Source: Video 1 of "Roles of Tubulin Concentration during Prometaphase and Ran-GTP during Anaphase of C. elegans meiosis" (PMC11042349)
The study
The authors film meiotic divisions inside living, anaesthetised C. elegans worms. They use auxin-induced degradation to remove the Ran regulators RAN-3 (Ran-GEF) or RAN-2 (Ran-GAP) and test what these proteins do in oocyte meiosis, where spindles form without centrosomes. They also study how soluble tubulin is distributed around the spindle.

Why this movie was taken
It is the control for the depletion movies. The frames are labelled "WT, 4hr Auxin": the worm expresses TIR1 and was on auxin for 4 hours; the text describes such controls as having no degron tag. Green is GFP::tubulin (microtubules and free tubulin); magenta is mCherry::histone (chromosomes). Single panel; the related figure describes in utero imaging in a single focal plane. 29 frames. The printed clock runs from -420 to -392 s, about 1 s per frame, but the methods state 30 s intervals for meiosis movies, so the clock step may be wrong; time zero is not explained. Scale bar 5 µm.

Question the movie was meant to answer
What do the spindle and chromosomes look like, and how do they change over time, during meiosis I in an auxin-treated control?

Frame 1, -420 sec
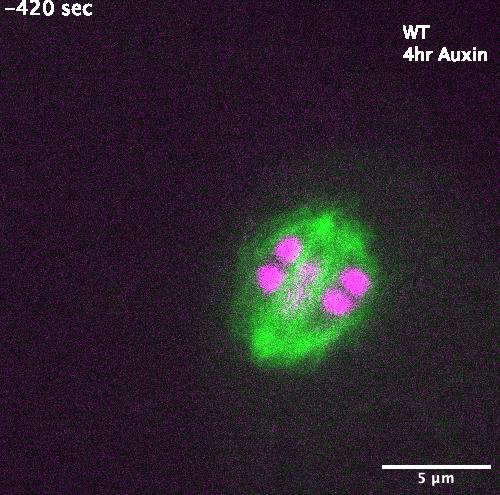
The C. elegans oocyte builds its meiosis I spindle without centrosomes: microtubules form around the chromosomes, and motors and crosslinkers sort them into two poles. In other systems, chromatin-bound Ran-GEF (here RAN-3) makes Ran-GTP, which frees spindle assembly factors from importins, while Ran-GAP (RAN-2) promotes its hydrolysis. The study removes each regulator to ask what the oocyte needs it for. This control should keep both, so it shows the normal division under auxin and the anaesthetic.

The oocyte already has a bipolar spindle, most likely at metaphase I. GFP::tubulin is concentrated at two opposite ends about 7 µm apart, with fainter fibres running between them past the chromosomes. mCherry::histone marks two sharp two-lobed bodies and a fainter, probably out-of-focus one between them. Each is best read as a bivalent, a pair of homologs held together by cohesin, with its lobes facing opposite poles. The three lie side by side across the spindle's middle, so they look aligned and bioriented, and the lobes remain close together, with no clear sign of anaphase. The oocyte has six bivalents, so the others presumably lie outside this plane. Tubulin falls off through a dim halo into darker cytoplasm; the halo could be free tubulin, out-of-focus microtubules, or both.

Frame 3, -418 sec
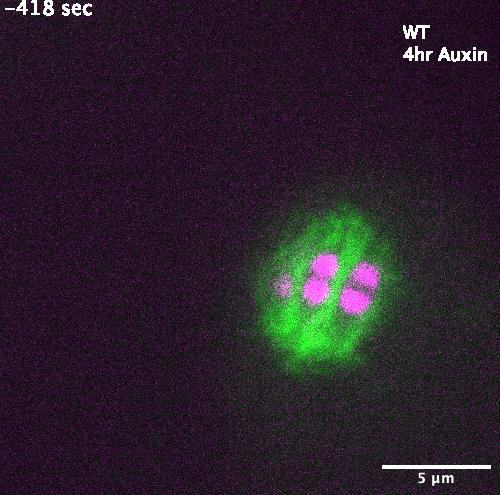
The oocyte still holds its homologs together, with no onset of anaphase: in the two sharp bivalents the lobes sit about 1.1-1.3 µm apart, close to the earlier spacing, and the spindle remains roughly 7 µm long. The central bivalent has become sharp while one outer neighbour has faded to a single dim lobe, so the spindle has probably rolled or moved through the focal plane. The spindle has also shifted by about 1 µm, and the faint edge of the oocyte cytoplasm shifts with it. The oocyte or worm is therefore moving, more than the spindle within the oocyte. In this plane the spindle axis lies nearly parallel to the closest oocyte edge, the usual position before the rotation that precedes anaphase in this species (PMC7571700), so that rotation has not visibly begun.

This new slice shows microtubule bundles running pole to pole between neighbouring bivalents, alongside the chromosomes. That fits other work in worm oocytes, where lateral bundles ensheath bivalents and a ring of chromosomal passenger and motor proteins, unlabelled here, encircles the gap between homologs.

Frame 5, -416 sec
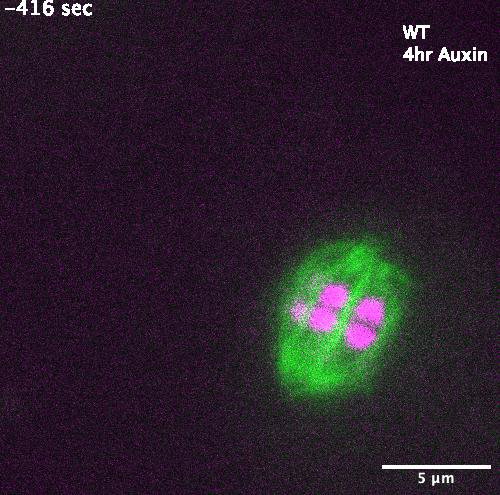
The oocyte remains in metaphase I: the spindle travels as one unit while its internal geometry holds steady. Chromosomes and both poles have moved together by about 1.5 µm, yet the lobes of the two sharp bivalents are still 1.1-1.2 µm apart and the spindle is still about 7 µm long. The oocyte's edge moves the same way by a similar or slightly larger amount, so the whole oocyte is probably shifting, through worm movement, rather than cytoplasm streaming past or motors pulling homologs apart. The spindle axis still runs nearly parallel to the nearest edge.

A second faint mCherry::histone lobe now appears poleward of the dim one, forming a pair roughly parallel to the sharp bivalents. This supports reading the dim body as another bioriented bivalent mostly outside the focal plane.

A GFP::tubulin bundle still passes between the two sharp bivalents, consistent with lateral microtubules helping to hold them in place. Cohesin presumably still links the homologs, since there is no sign that separase has begun to release them.

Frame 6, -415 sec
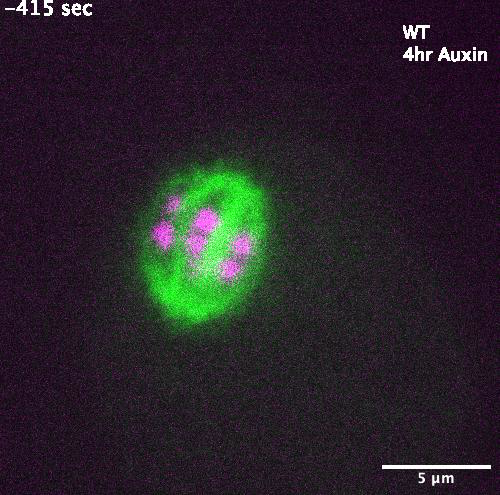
The oocyte still holds its homologs in a metaphase I arrangement, although the whole spindle has travelled about 7 µm in one frame. Spindle length remains near 7 µm and its tilt is similar. The oocyte's edge has jumped by the same distance in the same direction, leaving the spindle at almost the same place under the cortex. So the worm moved, or the field was recentred; cytoplasmic flow did not carry the spindle through the oocyte. The axis still runs nearly parallel to the nearest oocyte edge.

Three bivalents now lie in the plane, with their axes roughly parallel, and the formerly dim outer pair is clearly two-lobed, strengthening its reading as a bioriented bivalent. Lobe spacing is about 1.1 µm in the middle pair, 1.3 and 1.5 µm in the others. The wider outer gap could come from a new optical section or slight stretching; it is not coordinated anaphase separation. GFP::tubulin still fills the channels between bivalents and accumulates toward both poles, so microtubule support appears maintained.

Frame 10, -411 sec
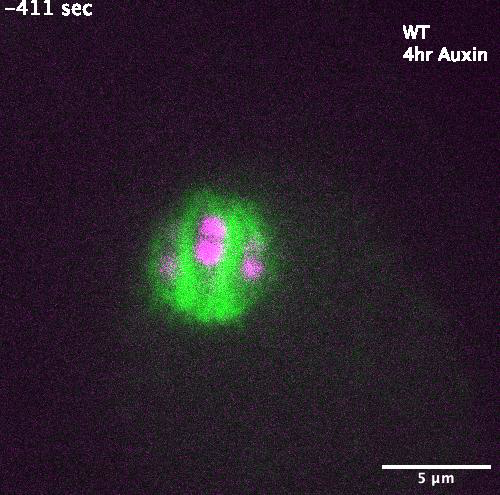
The oocyte still holds its homologs together, but its spindle now looks shorter and rounder, about 6 µm long against roughly 7 µm, with little change in width. In other work on worm oocytes, spindles shorten before anaphase as the anaphase-promoting complex becomes active, so this could be the start of that step. Tilting is at least as likely: GFP::tubulin has dimmed mainly at one pole, and one outer bivalent has lost its lobe on that same side, as if that end were leaving the focal plane. The spindle axis also tipped slightly one way and then swung back about 25°, while the outer bivalents came into or left focus in turn.

Whole-spindle travel has nearly stopped. The middle bivalent is now sharp, with its lobes still about 1.1 µm apart and a narrow histone-poor gap between them, so chromosome separation has not begun. Thick microtubule bundles flank it on both sides, supporting lateral attachment. The wider gap noted in one outer bivalent has not spread to the others.

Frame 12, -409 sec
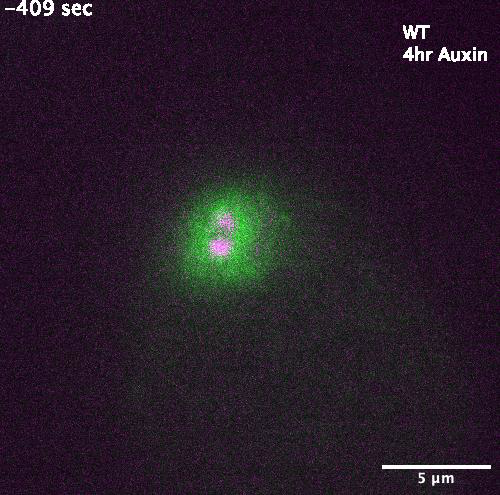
The oocyte's metaphase I spindle is probably moving out of the focal plane rather than disassembling or entering anaphase. GFP::tubulin and mCherry::histone dim together, the outer bivalents disappear first, and the sharp microtubule bundles beside the middle bivalent blur into a diffuse cloud. Microtubule depolymerisation alone would not dim the chromosomes.

The middle bivalent's lobes remain about 1.2 µm apart, so this homolog pair shows no separation. The lobe nearer the weaker pole fades first, which strengthens the earlier suggestion that this end is tilted farther out of focus. The visible spindle is now narrower as well as shorter, roughly 5 µm long and 4 µm wide, as expected for a slice near its edge. The apparent shortening is therefore weak evidence for APC-driven remodelling, though real shortening cannot be excluded. The remaining bivalent probably lies toward one side of the chromosome array, with the others out of plane. Cytoplasmic flow or worm movement could account for the shift.

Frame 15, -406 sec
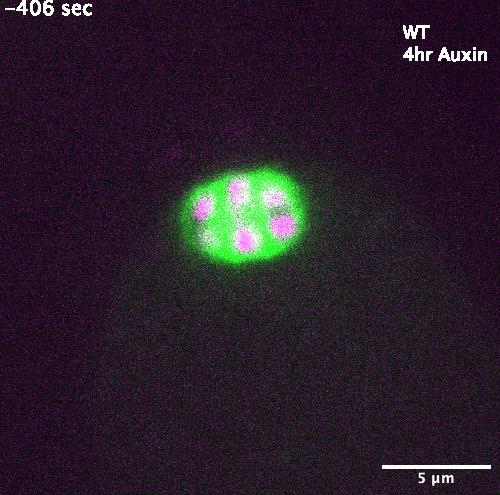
The oocyte has probably shortened its spindle and may be starting to separate homologs. The whole structure returns to focus in a single step, with three side-by-side chromosome pairs. Pole-to-pole length is about 4.4 µm, against roughly 7 µm earlier, while width is about 5.7 µm. Because the spindle is now sharp, the shortening I attributed mainly to defocus was probably at least partly real.

The spindle has also turned. Its axis, nearly parallel to the nearest oocyte edge through metaphase, has swung about 30° in the plane since -415 s and now points toward the edge, with one end close against it. This fits the rotation that precedes anaphase in other worm oocytes (PMC7571700), though the turn itself fell largely in the defocused frames.

The middle lobes are 2.3 µm apart, up from about 1.1 µm, with faint histone signal between them; the outer pairs remain near 1.5 µm. This suggests early, uneven anaphase I, unless the middle lobes belong to different bivalents. GFP::tubulin is brighter than at any earlier time and fills most of the spindle. Refocusing contributes, but tomograms of worm oocytes show microtubule number nearly doubling at early anaphase (PMC8225387). Darker gaps remain within the outer pairs, where midbivalent rings may exclude microtubules.

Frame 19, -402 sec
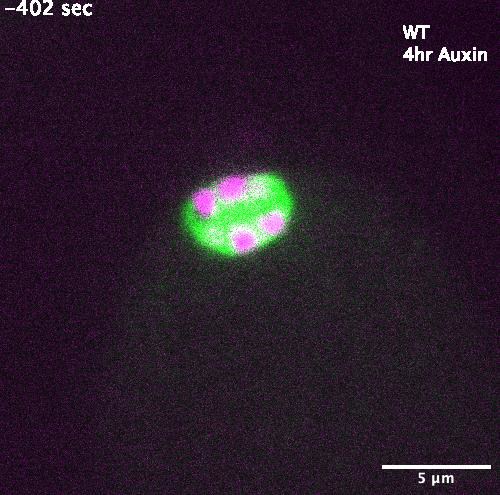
The oocyte has entered anaphase I: its homologs now form two opposing rows, about 2 µm apart, with GFP::tubulin filling the space between them. The middle pair has widened only from 2.3 to about 2.6 µm, but one outer pair lagged near 1.4 µm before opening to about 1.8 µm, losing the dark gap between its lobes. The remaining outer pair is too blurred to measure well. The earlier unevenness now looks like staggered separation, presumably after separase cut the cohesin joining homologs.

The spindle shortened further, to about 3.7 µm, so the poles came in while the chromosomes moved apart. Several chromosomes now sit almost at the spindle's ends, with little tubulin beyond them. This resembles anaphase A in other worm oocytes, where chromosomes reach shrinking poles before the spindle elongates. The tubulin between the rows is probably the early central spindle, whose microtubules could later push them apart.

The spindle lies near the edge of faintly fluorescent cytoplasm, probably the cortex, with its axis roughly perpendicular to it, as needed for polar body extrusion.

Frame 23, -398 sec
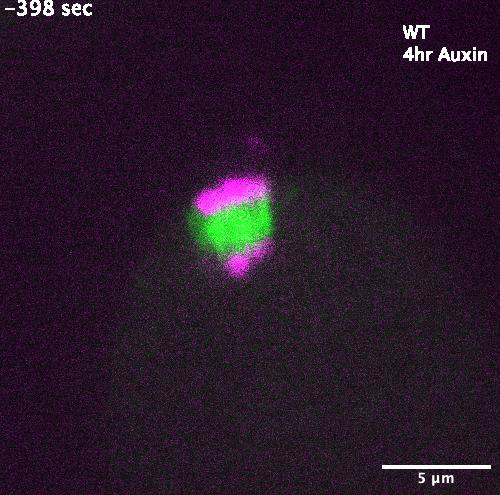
The oocyte has passed from chromosomes reaching the poles to the two sets being driven apart, the anaphase B-like phase. The rows are now about 3.0-3.3 µm apart. GFP::tubulin has disappeared from the chromosomes' poleward faces and persists as a compact block between the rows, now about 3.8 µm wide against roughly 5 µm. So the poles have been dismantled while the central spindle that I expected earlier remains and lengthens. In other worm oocytes, such inter-chromosomal microtubules push homologs outward, helped by the CLASP protein CLS-2 and needing no kinetochore fibres; that is probably happening here.

The separation is asymmetric: the row at the cortex barely moves, while the inner row moves about 1 µm into the cytoplasm. The cortex probably acts as a backstop, holding the set destined for the polar body. Chromosomes in the cortical row have packed into a continuous bar. The inner row looks dimmer, probably because it is leaving focus. No polar body furrow is visible yet.

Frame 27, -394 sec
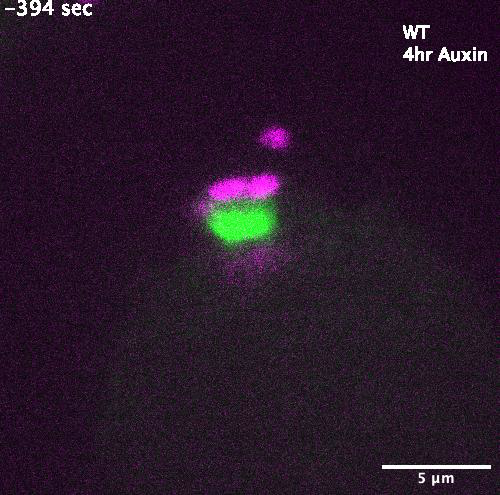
The oocyte pushes its homolog sets about 1 µm further apart, to roughly 4.2 µm, as the GFP::tubulin block between them lengthens from about 2.3 to 3.1 µm. The inner set does most of the moving, supporting outward pushing by the central spindle against a nearly fixed cortex. Separation then levels off, and a gap briefly reveals two parallel microtubule bundles.

The oocyte now begins to furrow around the spindle. From -395 s the edge of the faint cytoplasm beside the midzone falls back, and by -394 s it lies about 2 µm deeper on one flank and about 1 µm deeper on the other, while the cortical set stays outside, beyond the dip. This is probably polar body ingression; in other worm oocytes the contractile ring moves inward past one chromosome set before constricting (PMC7571700).

In the last step, GFP::tubulin contracts to a compact block about 1.8-2 µm long beside the cortical set. The inner chromosomes blur at the same time, so tilt of that end out of focus explains at least part of this shortening.

A compact mCherry::histone body, faint before, becomes sharp about 2 µm beyond the cortical set, apparently outside the oocyte. It is possibly a sperm nucleus; a first polar body would imply meiosis II, but no earlier extrusion was seen.

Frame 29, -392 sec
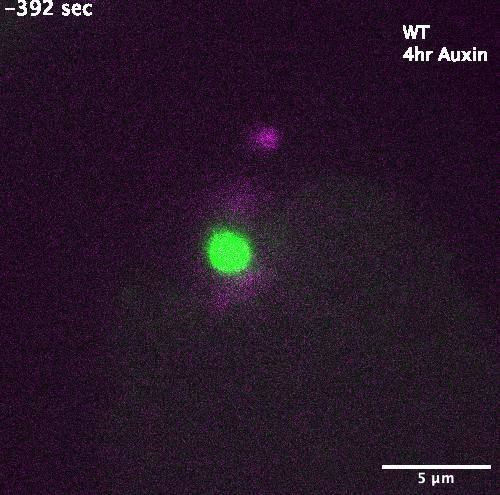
The oocyte is now compacting its central spindle in late anaphase, probably as a polar body ring closes around it. The GFP::tubulin block narrows steadily from about 3.2 to 2.8 and then 2.2 µm across while staying about 2 µm long, turning into a bright ball between the two chromosome sets. Because the ball stays sharp and bright, its compaction is probably real, which weakens my earlier emphasis on tilt.

The furrow persists as a notch in the cytoplasm, and the ball sits in it. On one flank the oocyte edge remains about 2.4 µm deeper than before ingression, level with the inner chromosomes. On the other flank cytoplasm rises again as a rounded shoulder, so in this plane the ingression looks one-sided. The ball's shift of over 1 µm inward, away from the cortical set, fits a ring that has passed those chromosomes and is squeezing the midzone, though the ring itself is unlabelled.

Both homolog sets blur but remain about 4 µm apart, so neither regressed; probably both ends have left the plane. The outer histone body barely moves with the spindle, so it is probably separate. This auxin-treated control completed homolog separation and began polar body ingression, but scission is not shown.

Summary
The C. elegans oocyte divides its chromosomes on a spindle without centrosomes, using microtubules that run alongside bivalents rather than only ending on them. From -420 to about -411 s the oocyte stayed in metaphase I: bivalents lay side by side, lobes about 1.1-1.5 µm apart, on a bipolar spindle roughly 7 µm long, lying nearly parallel to the nearest oocyte edge. The spindle's displacements matched those of the oocyte's edge, so the oocyte or worm moved, not the spindle within it. Defocus around -409 s hid most of the transition. By -406 s the spindle had shortened to about 4.4 µm, turned to point toward the cortex, and one pair of lobes had widened, probably after APC and separase activation, which are known from other work but unlabelled here. By -402 s the homologs formed two rows near the shrinking poles. By -398 s polar tubulin had gone and microtubules filled the space between the rows, which reached about 4.2 µm apart by -395 s, probably pushed by this central spindle. From -395 s the cytoplasm furrowed beside the midzone, and by -392 s the central spindle had compacted into a ball about 2 µm across within that notch. At 30 s per frame, this spans about 14 minutes. In published controls, anaphase B lasts about 250 s (PMC10775986); the nine or ten frames it takes here therefore fit 25-30 s steps, not 1 s.

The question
The movie answers partly, and fairly clearly for the overall sequence. In this auxin-treated control the spindle is bipolar with aligned, two-lobed bivalents (-420, -415 s). It then shortens and turns toward the cortex as homologs begin to part (-406, -402 s), loses its poles, and keeps microtubules between two separating sets (-398 to -395 s). That midzone finally compacts as the oocyte edge ingresses beside it (-394 to -392 s), and no chromosome visibly lags between the sets.

Several points remain open. The single plane never shows all six bivalents, spindle assembly precedes the movie, and defocus obscures the start of shortening and most of the rotation. The contractile ring is unlabelled and polar body scission is not reached. The doubtful clock prevents firm rates, and one oocyte shows no variability.

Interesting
1. Separation is asymmetric: from -402 to -395 s the cortical set barely moves while the inner set travels inward. The cortex may act as a backstop, so central spindle pushing mainly displaces the inner set. I am moderately sure, because tilt and whole-spindle drift contribute. Test: 3D imaging with a membrane marker, and laser cutting of the central spindle.

2. Homologs seem to part unevenly: at -406 s the middle lobes are 2.3 µm apart and the outer pairs about 1.5 µm. Cohesin cleavage or microtubule load may differ between bivalents. Confidence is low, since those lobes could belong to different bivalents. Test: fast 3D tracking with labelled cohesin (REC-8 or COH-3/4) and separase.

3. A compact histone body lies beyond the cortical set, faint from about -404 s, sharp from -396 to -394 s and dimmer at -392 s. It could be a sperm nucleus outside the oocyte; similar small histone bodies lie outside embryos in another movie of this study. A first polar body would make this meiosis II, and two lobes alone cannot exclude that, because the study describes meiosis II univalents as two-lobed too. Confidence is low. Test: membrane and sperm labels, filming from ovulation.

